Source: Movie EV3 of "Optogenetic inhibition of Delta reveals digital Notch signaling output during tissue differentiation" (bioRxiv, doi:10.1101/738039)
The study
The authors put a light-sensitive CRY2 tag into the endogenous Notch ligand Delta (Delta::CRY2), use blue light to interfere with Notch signalling at chosen times, and follow transcription of the Notch target gene sim live.

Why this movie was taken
It is one of a series in which signalling was allowed for different times before photo-activation. Here a Delta::CRY2 embryo had 25 min of signalling from the onset of cycle 14, then repeated 488 nm illumination. It carries MCP-GFP and a sim-MS2 reporter: MCP-GFP binds nascent sim-MS2 transcripts, so bright nuclear spots (white on grey) mark sites of active sim transcription. sim is a marker of the mesectoderm, the cells flanking the mesoderm. Single panel; each frame is a maximum projection of 63 confocal slices 0.4 µm apart, one every 30 s. Filming was started when sim spots were visible and was planned to run until the onset of ventral furrow formation. The printed clock, read as min:s, runs from 00:00 to 13:30. Scale bar 10 µm.

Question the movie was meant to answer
After this period of signalling before photo-activation, do the number, position and brightness of sim transcription spots change over time, and if so how?

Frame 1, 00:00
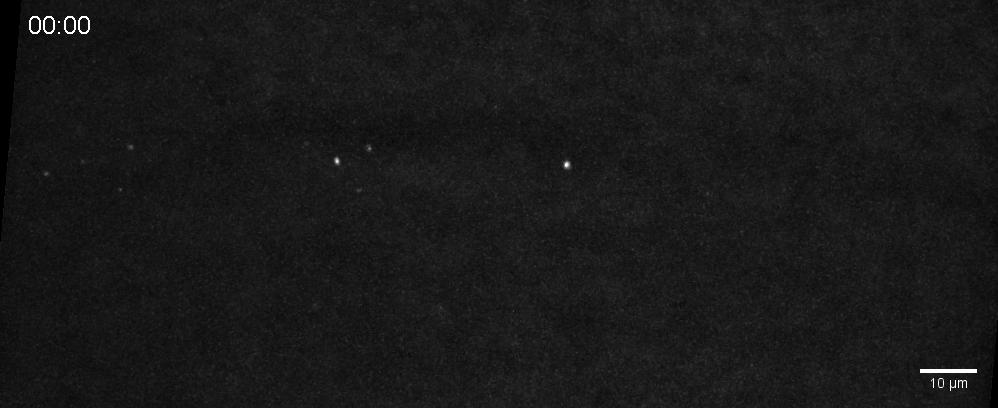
The embryo has begun transcribing sim, but only in a few nuclei. In cycle 14, cells form around the nuclei of the syncytial blastoderm. From other work, Delta in the ventral mesoderm activates Notch in the adjoining cells, and the cleaved Notch intracellular domain joins Su(H) to switch on sim, together with Dorsal and Twist. Snail keeps sim off in the mesoderm itself, and Su(H) without active Notch represses it further dorsally, so expression narrows to a single row of mesectoderm cells on each side.

Two nuclei carry strong MCP-GFP spots, so their loci probably hold many nascent transcripts; about half a dozen much weaker spots suggest loci starting, pausing or firing weakly. Nearly all lie in a loose band roughly one or two cells wide along the embryo, with long silent gaps, as expected for one patchily active mesectoderm row. No second row is evident; it may be silent or outside the field.

These loci had 25 min of signalling before illumination. Because 488 nm light both excites GFP and activates Delta::CRY2, filming now interferes with the ligand. The test is whether sim, once started, can spread, persist or must shut down without continued input; one frame cannot tell.

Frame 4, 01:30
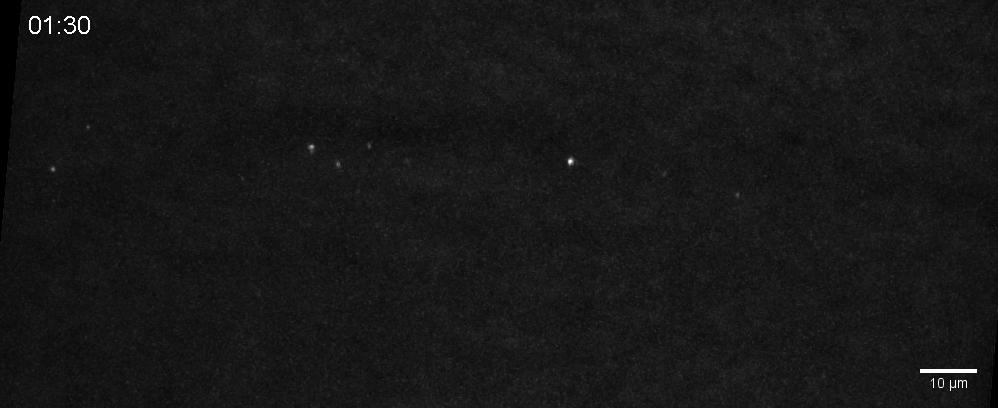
Individual sim loci are changing output independently, with no shared switch-on or shutdown. One of the two strong nuclei loses about 40% of its MCP-GFP signal in the first 30 s and keeps declining, to roughly a third of its start by 01:30. That spread-out fall fits initiation slowing while polymerases already on the gene finish and release their transcripts; elongation takes an estimated 1.6–2.5 min in related mesectoderm reporters (PMC6706658). A close neighbour, barely detectable at the start, strengthens progressively to 01:30. The other strong locus stays bright throughout, which argues against general bleaching as the cause of its partner's drop.

Some weak loci toward one end of the row go dark while another appears, and two faint spots show up along the previously silent stretch at the other end, though these still need confirming. Active loci remain few and within the same loose band.

New activity under 488 nm light does not prove that Delta still signals: Notch intracellular domain made earlier could sustain it, or Delta::CRY2 inhibition may be incomplete. Ninety seconds is also short relative to transcript elongation and loss of existing activator, so persistence remains unresolved.

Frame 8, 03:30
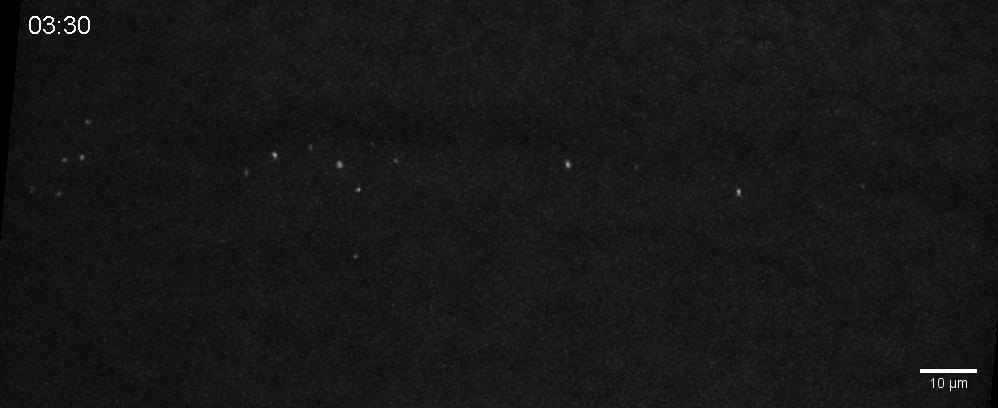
More cells in the row are now transcribing sim, so the pattern is filling in under 488 nm light instead of shutting down. Detectable loci roughly double, from about eight or nine to about fifteen, although several remain faint. The cluster at one end grows from two to five by 02:30, and in the central group two loci strengthen progressively to 03:30, one of them where a faint spot had shown at 00:00 and then gone dark.

Output is also evening out. The long-lived strong locus fades to moderate from 02:30 while its distant neighbour strengthens and holds, confirming one of the two faint spots noted earlier. The formerly strong central locus, which had dropped to about a third, recovers to about two thirds of its starting signal, so its promoter has probably resumed loading polymerases.

One weak locus, persisting from 02:00, lies two or three cell widths outside the band; it may be a stray activation, and its cell identity is unclear.

This recruitment argues against immediate collapse. Existing Notch intracellular domain or residual Delta signalling could each explain it. Polymerases that initiated before illumination are a weaker explanation for loci still strengthening at 03:30, if sim-MS2 elongates as fast as related mesectoderm reporters (estimated 1.6–2.5 min, PMC6706658).

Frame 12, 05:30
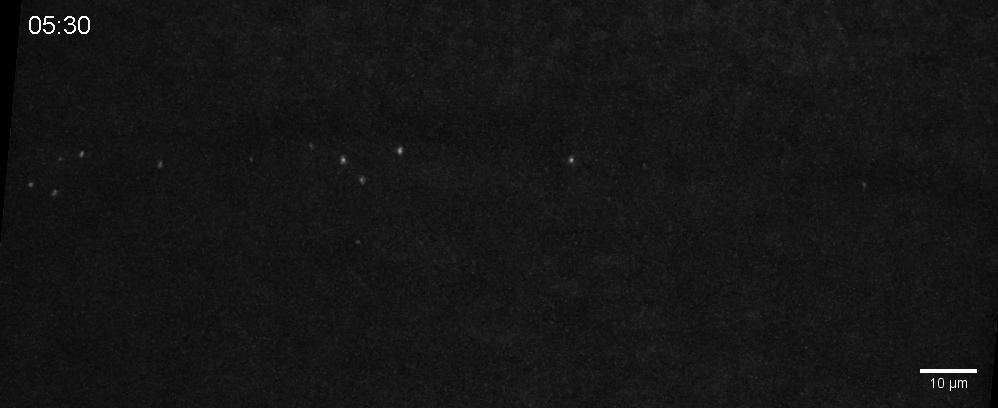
Recruitment has levelled off, and sim is now turning over locus by locus. About a dozen loci remain detectable, slightly fewer than at 03:30, still largely in one row. Two strong loci shut down: one in the central group fades stepwise and is gone by 05:00, and the distant one holds to 04:00, then disappears by 05:30. Declines over 1–1.5 min fit polymerases finishing and releasing their transcripts after initiation stops.

Meanwhile a weak central neighbour climbs to become the brightest locus at 04:30 and stays strong, and a new locus appears in the gap between the central and end groups. The long-lived locus dips at 04:00–04:30, then recovers, so its promoter can probably reinitiate.

Strengthening this late makes polymerases loaded before illumination a less likely sole explanation; persistent Notch intracellular domain or residual Delta signalling fits better. The out-of-band locus persists weakly, so it is a sustained source rather than a momentary flicker.

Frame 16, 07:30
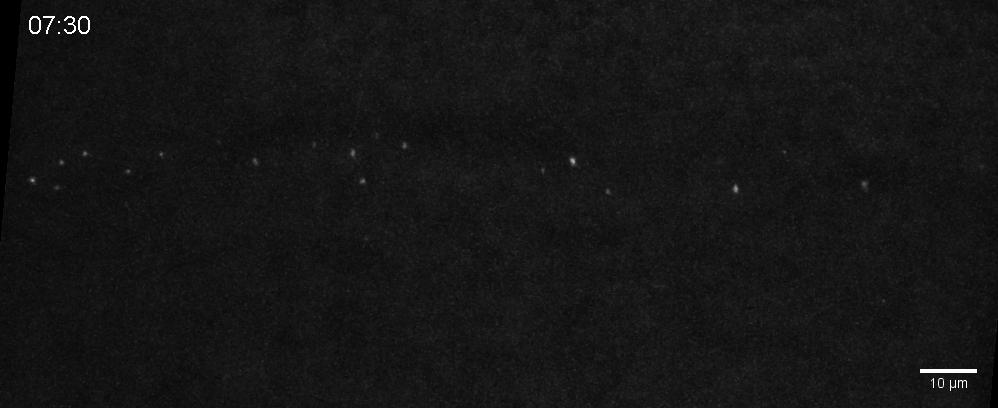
Recruitment has resumed, so the plateau at 05:30 was a pause rather than the end of filling in. Detectable sim loci rise from about thirteen to seventeen or eighteen, mainly along the sparse far half of the row. There, the distant strong locus that went dark by 05:30 probably restarts: after about a minute of silence a spot reappears weakly at 06:30 in the same place and is one of the strongest by 07:30, as expected if polymerases reload its promoter in quick succession. Without a nuclear marker, a nucleus overlying it in the projection cannot be fully excluded. A weaker locus persists from 06:00, and the far-end one strengthens; another flickers off within a minute.

Central output moves the other way: its brightest locus holds to 06:30, then weakens alongside a neighbour, while the isolated strong locus beyond them intensifies. Such opposing changes argue against uniform bleaching or shared shutdown.

Renewed strong firing after 6 min of 488 nm light further favours persistent Notch intracellular domain or incomplete Delta inhibition. The out-of-band locus brightens briefly at 06:30 and is still faintly detectable at 07:30, so this stray activity has weakened but not stopped.

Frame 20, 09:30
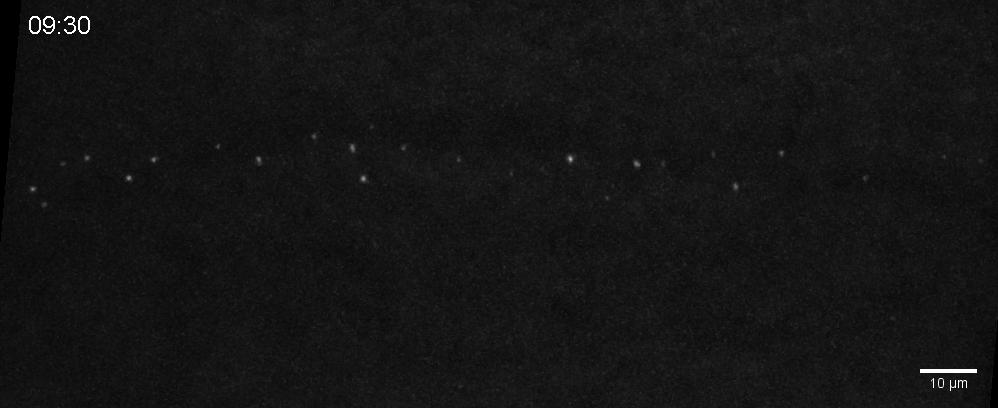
The mesectoderm row is nearing continuous activity under 488 nm light: detectable sim loci rise from about eighteen to roughly two dozen, many now only about one cell diameter apart. Recruitment is strongest in the sparse far half. Beside the isolated strong locus, two neighbours appear at 08:00–08:30; one grows to moderate strength by 09:30 and lies about where a spot had flickered at 06:00, so it is probably that cell firing again. A third faint locus joins from 08:30, and a weak one further along strengthens. Faint spots in the central gap and at the far end need confirming.

More cells transcribe, but output per locus is not rising everywhere. The restarted far-half locus peaks at 08:00 and weakens by 09:30, and the far-end locus fades. In the near half, one locus almost vanishes at 08:00–08:30 and returns, so its promoter probably reinitiates.

Late firing strengthens the case for lasting Notch intracellular domain or residual Delta signalling, but cannot separate them. The faint out-of-band locus is lost by 09:00, so activity mainly fills the row. One other faint spot, more than 20 µm outside it, persists through the interval, and its identity is unclear.

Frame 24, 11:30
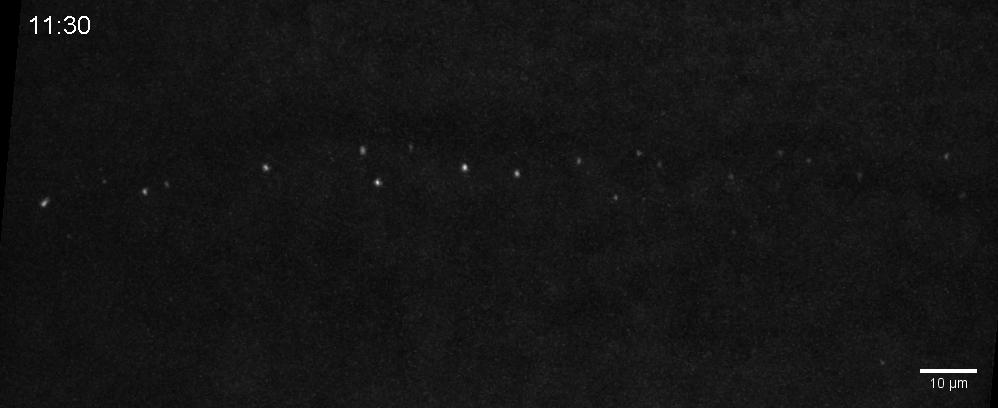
The mesectoderm row has stopped gaining active cells, and sim output is moving between its parts instead of collapsing. Detectable loci slip from about two dozen to around twenty. Both faint central-gap loci are now confirmed: they strengthen from 10:00 and rank among the brightest by 11:30, so their promoters are probably loading polymerases rapidly.

The formerly isolated strong locus instead holds to 10:00, then declines over 1.5 min to about 40% of that level. Beyond it, several moderate loci dim, although the one at the far end brightens at 10:00–10:30 and holds. In the near half, several weaker loci go dark while the strongest persist, two of them brightening.

This losing side could be an early decline as Notch intracellular domain runs out, but similar dips have reversed before. Strengthening 10–11 min into illumination still fits lasting Notch intracellular domain or residual Delta signalling.

The faint spot far outside the row brightens and moves about 8 µm further away, while most of the row shifts by 2–3 µm at most. A weak locus at the near end, previously part of the row, also slips out toward the same side. Shared direction suggests cells on that side are beginning to move, though a mobile particle cannot be excluded for the distant spot.

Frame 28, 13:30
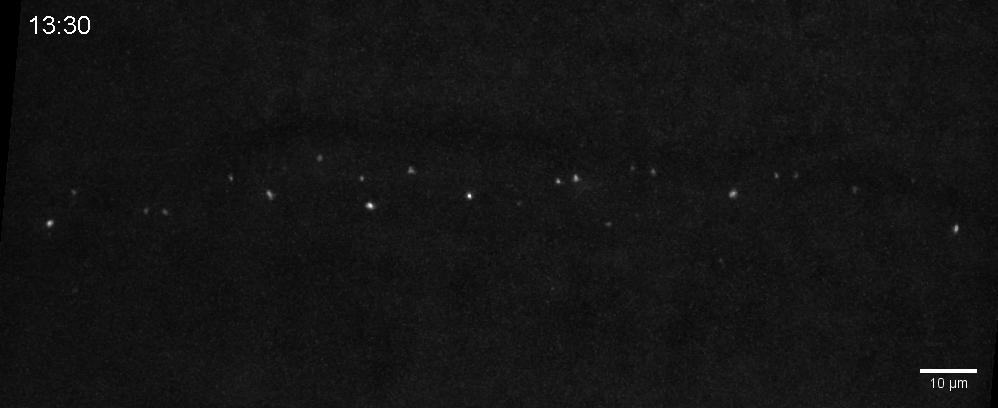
The mesectoderm row is still transcribing sim after 13.5 min of 488 nm light, so the dip at 11:30 was not the start of a shutdown. Detectable loci recover only slightly, from about twenty to twenty-two or so, as weak ones join in the near half from 12:30–13:00. Their summed MCP-GFP signal rises more, by roughly a third, to its highest level of the movie. The gain is uneven: two far-half loci climb from weak to strong, one at the far end and one the locus that restarted at 06:30, and the long-lived strong locus dips at 12:00, then recovers. One central-gap locus fades almost to background while the other holds. A near-half neighbour almost vanishes at 12:30, then partly recovers, again suggesting reinitiation.

The row also shifts sideways by roughly 3–6 µm, mostly after 12:00. The distant spot moves the same way but faster, reaching the edge of the field by 13:00, and the stray near-end locus also outruns the row. A new faint locus about two cells outside the row, on the same side, persists from 11:30. Movement toward one side probably reflects mesoderm converging near gastrulation, though no furrow is clearly resolved.

Recruitment and renewed firing thus continue without collapse. Lasting Notch intracellular domain or residual Delta signalling could explain this; this movie alone cannot separate them.

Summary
In the cycle 14 embryo, Delta from the mesoderm activates Notch in adjoining cells. Cleaved Notch then joins Su(H), Dorsal and Twist to switch on sim in a single row of mesectoderm cells per side, while Snail blocks it in the mesoderm (all from other work). One such row is evident here.

At 00:00, after 25 min of signalling, about eight sim loci are detectable, two of them strong. Under repeated 488 nm light, more cells join: about fifteen loci by 03:30, a pause with slight loss at 05:30, seventeen or eighteen at 07:30 as the far half fills, and about two dozen at 09:30. The count dips to around twenty at 11:30, then recovers to about twenty-two at 13:30, when summed spot signal is at its highest. Individual loci rise, fade and often restart independently, so the row stays active while its strongest cells change. Late in the movie the row shifts sideways 3–6 µm, and spots beyond it move faster the same way, probably with tissue converging near gastrulation, but no furrow is clearly resolved.

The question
All three change. Active loci roughly triple (00:00 to 09:30), then hold at about 18–24 through 13:30. New activity mainly fills gaps within the same row (07:30, 09:30); a few faint spots appear outside it. Brightness changes locus by locus with no shared decline, and the summed signal rises by about another third between 11:30 and 13:30.

The movie clearly answers what happens in this embryo: sim continues and expands after 25 min of signalling. It answers only partly what that means. In unperturbed embryos mesectoderm reporters also switch on over about 10 min and then stay on (PMC6706658), so this recruitment could be near normal. Without a matched unperturbed control, a shorter-signalling embryo or a readout of Delta inhibition, persistent Notch intracellular domain and residual Delta signalling remain open. Notch-independent maintenance is less likely, because a related mesectoderm reporter shuts off early, within 20 min, when Delta runs short (PMC6706658). Faint spots make the counts uncertain by a few.

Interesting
1. Neighbouring cells fire sim asynchronously, and some silent or nearly silent loci recover (a far-half locus dark at 05:30–06:00 and strong by 07:30; the long-lived strong locus after 04:30 and again after 12:00; one in the near half, 08:00–09:30). This suggests promoter bursting despite shared inputs. Fairly sure of the fluctuations, less of bursting, since nuclei can move or overlap in projection. Test: track nuclei with a histone marker in 3D and compare two sim-MS2 alleles per nucleus.

2. The far half of the row joins later than the near and central parts, mainly 06:30–09:30. Cells there may have left mitosis 13 later or received less Notch signal. Moderately sure of the order in this one embryo; the cause is a guess. Test: time each nucleus's onset from its own mitosis in several embryos, lit and unlit.

3. One locus fires weakly two or three cell widths outside the row from 02:00 and is lost by 09:00; another faint one persists from 11:30. Both lie on the side toward which the row later moves, so they may be mesoderm cells escaping Snail; a sim reporter elsewhere also fires in some mesodermal cells (PMC6706658). Low confidence, since cell identity is unknown. Test: co-image Snail and a membrane marker, and measure how often such loci occur with reduced repressor.

